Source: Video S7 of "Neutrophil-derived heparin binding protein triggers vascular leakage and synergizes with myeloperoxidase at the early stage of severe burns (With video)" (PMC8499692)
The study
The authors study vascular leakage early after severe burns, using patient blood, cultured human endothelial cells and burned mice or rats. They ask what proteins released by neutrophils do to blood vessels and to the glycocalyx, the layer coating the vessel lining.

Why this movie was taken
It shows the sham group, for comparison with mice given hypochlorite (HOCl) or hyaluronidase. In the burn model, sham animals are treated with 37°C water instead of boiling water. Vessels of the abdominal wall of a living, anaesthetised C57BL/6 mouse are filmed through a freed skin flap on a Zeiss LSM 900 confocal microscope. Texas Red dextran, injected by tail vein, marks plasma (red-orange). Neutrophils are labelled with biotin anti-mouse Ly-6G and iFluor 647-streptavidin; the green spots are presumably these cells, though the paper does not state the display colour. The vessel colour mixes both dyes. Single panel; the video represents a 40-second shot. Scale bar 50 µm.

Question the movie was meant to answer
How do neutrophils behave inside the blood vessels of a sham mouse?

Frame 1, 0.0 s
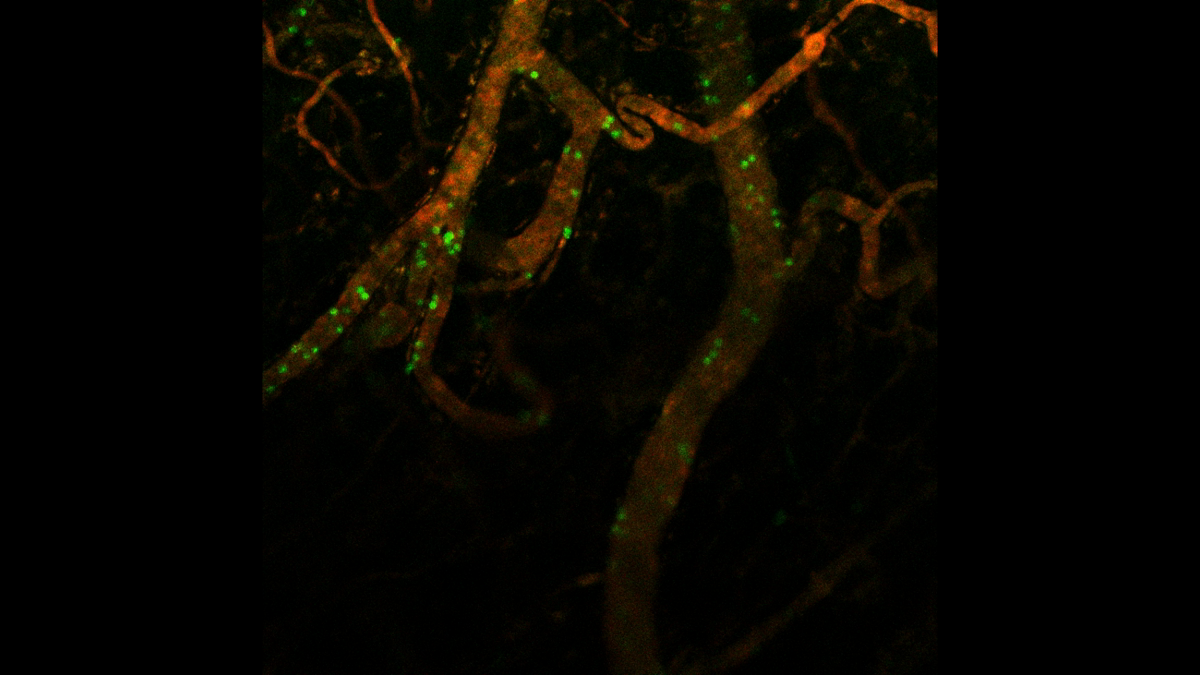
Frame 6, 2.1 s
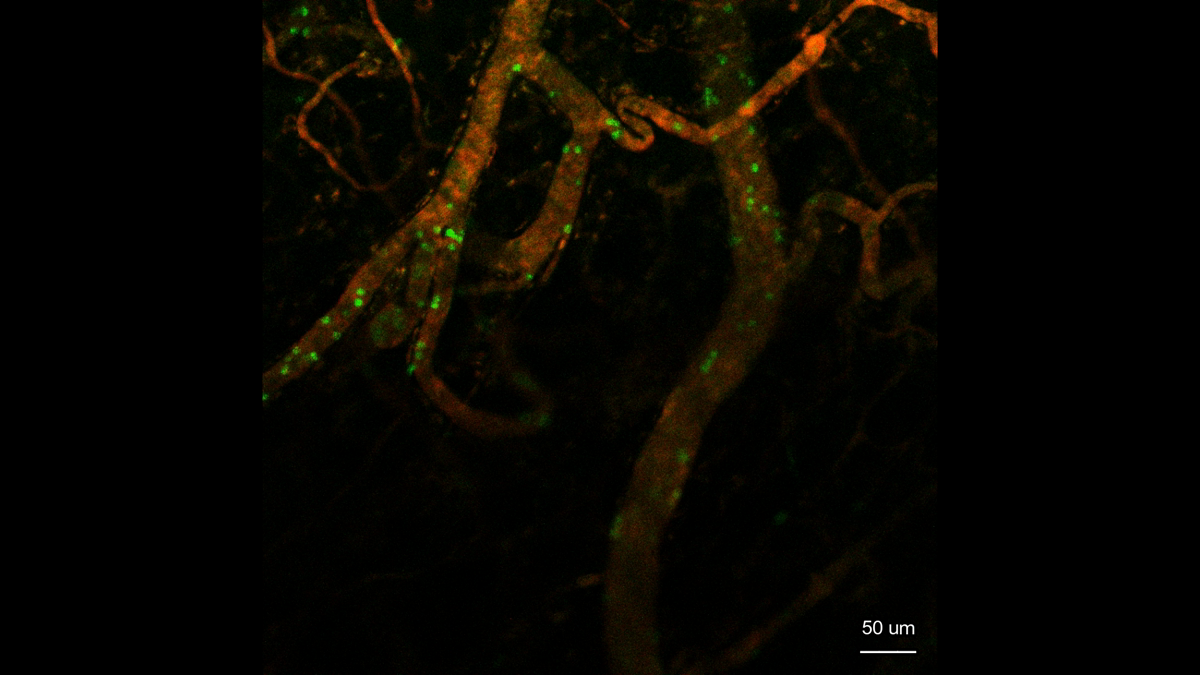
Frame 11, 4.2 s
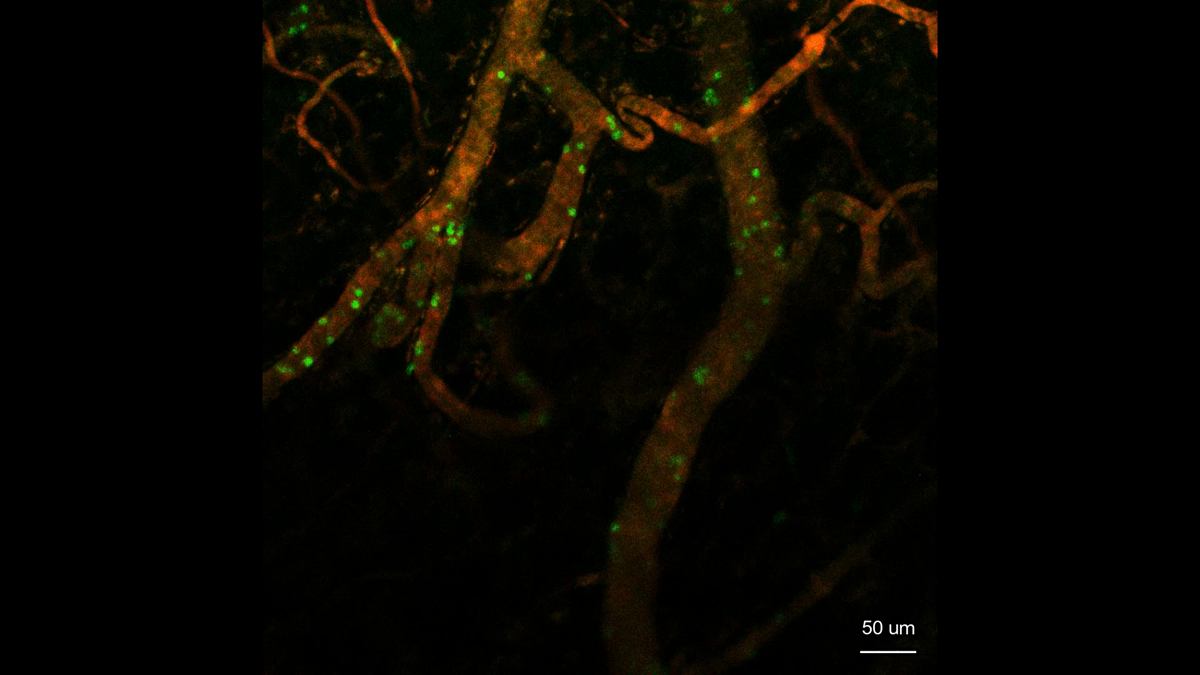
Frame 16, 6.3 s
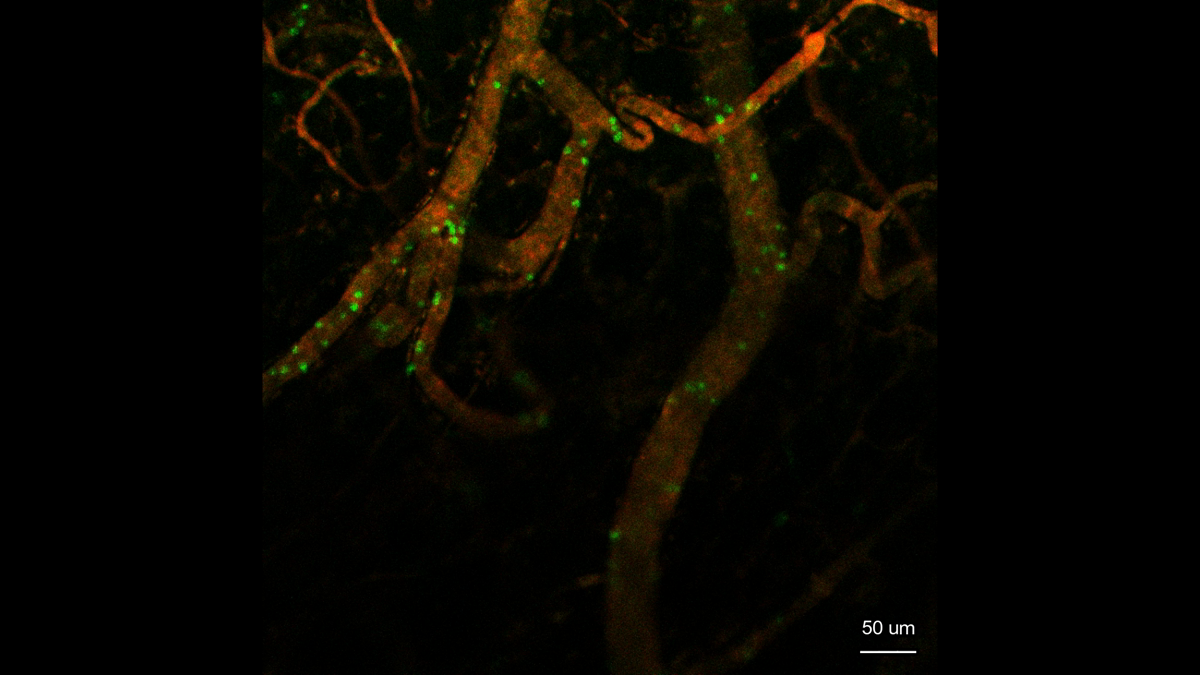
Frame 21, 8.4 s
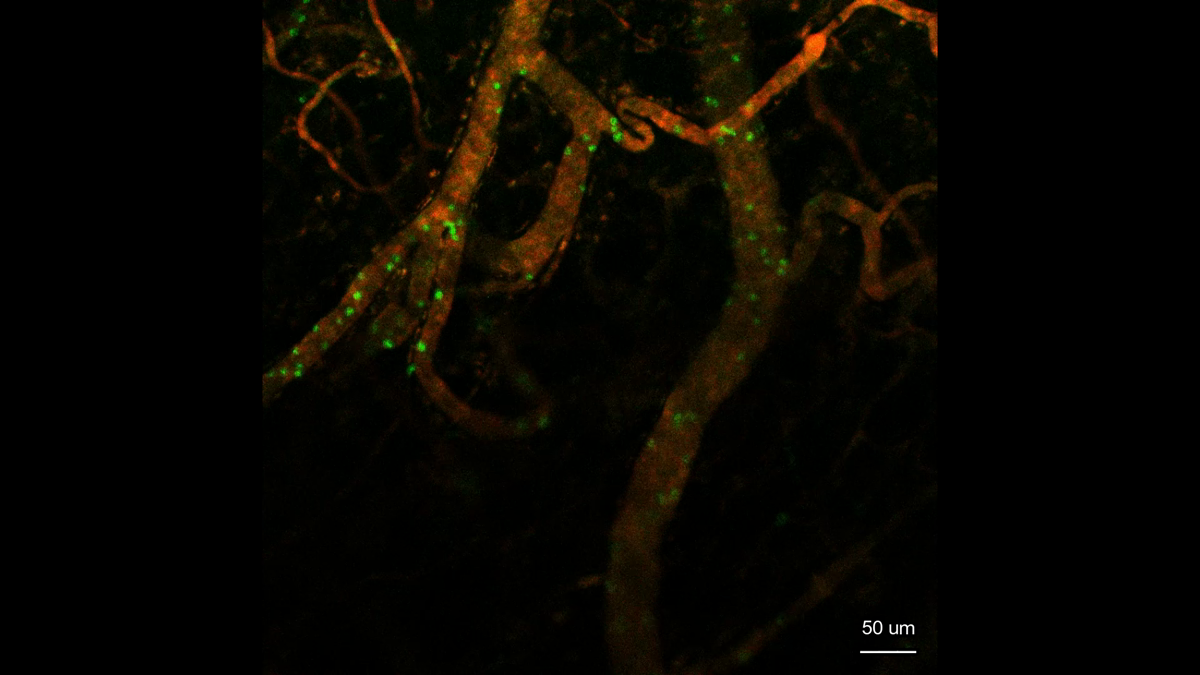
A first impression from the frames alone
Neutrophils assemble a ring around a dextran-free gap in the lumen. Seen: a gap without Texas Red dextran persists at the junction. Ly-6G-labelled cells sit first on one side of it, then progressively line its rim, reaching about five cells that barely move from about 33.7 s. Cells passing nearby keep moving, so the site is unusually sticky for a sham vessel. Inference: the gap could be a tissue post between merging limbs, a transluminal (intussusceptive) pillar, or a dextran-excluding platelet or unlabelled-leukocyte aggregate that collects neutrophils. These have different meanings: a post gives a stagnation point and extra endothelial surface, whereas an aggregate would be a small thrombo-inflammatory focus in a control animal.

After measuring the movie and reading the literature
Neutrophils gather around one fixed gap in a vessel
At one vessel junction in one sham mouse, about five labelled neutrophils slowly came to, crept along or stopped on the edge of a small fixed hole in the plasma dye, which may be a tissue post or leftover dividing wall, although this was not tested.

The decisive tests cannot be run on this movie: there is one plane, no vessel-wall or platelet label, no plasma velocity and only 40 s. What follows is one gap in one sham mouse.

Where several vessels meet, a small slit excludes plasma dye in all 20 distinct images (the file holds each image for five frames). It is about 10-12 by 4-5 µm, does not move, and keeps 17-32% of the surrounding dye signal. Labelled neutrophils lower the signal far less.

Neutrophils do line its rim. Half the rim is occupied at the start, about a third for most of 8-27 s as lower-right cells creep to the top or leave, and about three quarters from 31.5 s, when one cell arrives from the left and another approaches from the lower limb. The still ring rests on four images, and one cell is still creeping.

Three measurements count against a special capture site. On a full grid, three other places are as crowded or more crowded at the end, two of them beside a hairpin vessel at another junction. Only one of ten long-held arrest sites in the field is at the gap (scale-bar text removed). And a gap with neutrophils around it was seen in none of the two treated neutrophil movies. What is unique is the filled rim around an empty centre, matched at 0 of 14,735 other points; a fixed hole makes the centre empty, so this does not show that it attracts cells.

Rolling cells approach from the trunk and two lower limbs and leave by the left limb and, on weak signal, a U-shaped vessel. The gap lies about 4 µm from the line of the wall between the lower limbs, with a similar tilt, though the stretch between is filled. The best reading is a fixed post, more likely the leftover tip of that wall than a new pillar, where slowly rolling cells lodge. The post, low shear and any holding role are inferred. An unlabelled cell or clump, or overlapping vessels, remain possible.

The source paper says sham neutrophils flowed freely; the passages read and Figures 5 and 6 do not show this structure. Pillars at low-shear bifurcations are known (PMC2911408), as are mononuclear cells at intussusceptive chick vessels and geometry-dependent leukocyte arrest. I found no live record of neutrophils circling an intravascular post in title and abstract searches. It is real, modest and n=1.

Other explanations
1. Dextran-excluding unlabelled cell or platelet aggregate that collects neutrophils (about 20%). For: about one leukocyte in size. Against: no change of shape or place over 40 s, slit 4-5 µm wide, labelled cells lower red much less. Not excluded: an arrested cell can stay 40 s.
2. Overlapping vessels at different depths with a chink between (about 15%). For: limbs overlap or merge here, single plane. Against: dextran surrounds the gap on all sides, ring cells are similarly sharp. Not excluded.
3. General arrest in the prepared flap or junction crowding, with the gap a bystander (about 5% as the whole story; it may also act together with any of the above). For: 3 other places equal or exceed the late occupancy and 9 of 10 long-held sites are elsewhere. Against: an empty centre with such a filled rim occurs at 0 of 14,735 other points; but a fixed hole forces an empty centre, so this does not prove attraction.
4. Repeated frames, drift or compression: rejected for the gap and the cells.

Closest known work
Nearest: PMC2911408 (opened in passages): pillars in chick chorioallantoic membrane, mostly at bifurcations, in modelled low shear, aligned with the dominant vessel. Same: dextran-free slit at a junction. Differs: embryo, no leukocyte gathering in passages read.
PMC6533523 and PMC5578572 (opened in passages): mononuclear cells recruited in intussusceptive chick vessels and said to help form or stabilise pillars. Differs: treated chick tissue, mononuclear cells, no live neutrophils circling a post.
PMC6008471 (opened in passages): leukocyte arrest in mouse cranial venules most prominent at sudden expansions. Same: geometry. Differs: no post.
PMC8175082 (opened in passages): pillars trap erythrocytes in zebrafish ccm2 mutants. PMC7005619 (opened in passages): pillar holes and CD11b+ cells in colitis, counted separately.
Left as new: only the live sight of neutrophils creeping round one fixed gap, n=1.

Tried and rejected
Duplicate frames and drift as causes. Steady assembly from an empty rim. My own claim that crowding exceeds the rest of the field: fails on the full grid, where 3 other places match or beat it. First grid run was contaminated by scale-bar text and was redone. Lumen specks in S8 as similar gaps: automatic candidates appear mostly at vessel edges and the specks change in frames viewed. Branch-mouth clustering in S9: 1 of 2 (0.11 vs control 95th percentile 0.09, 99th 0.12; the other 0.01), weak.

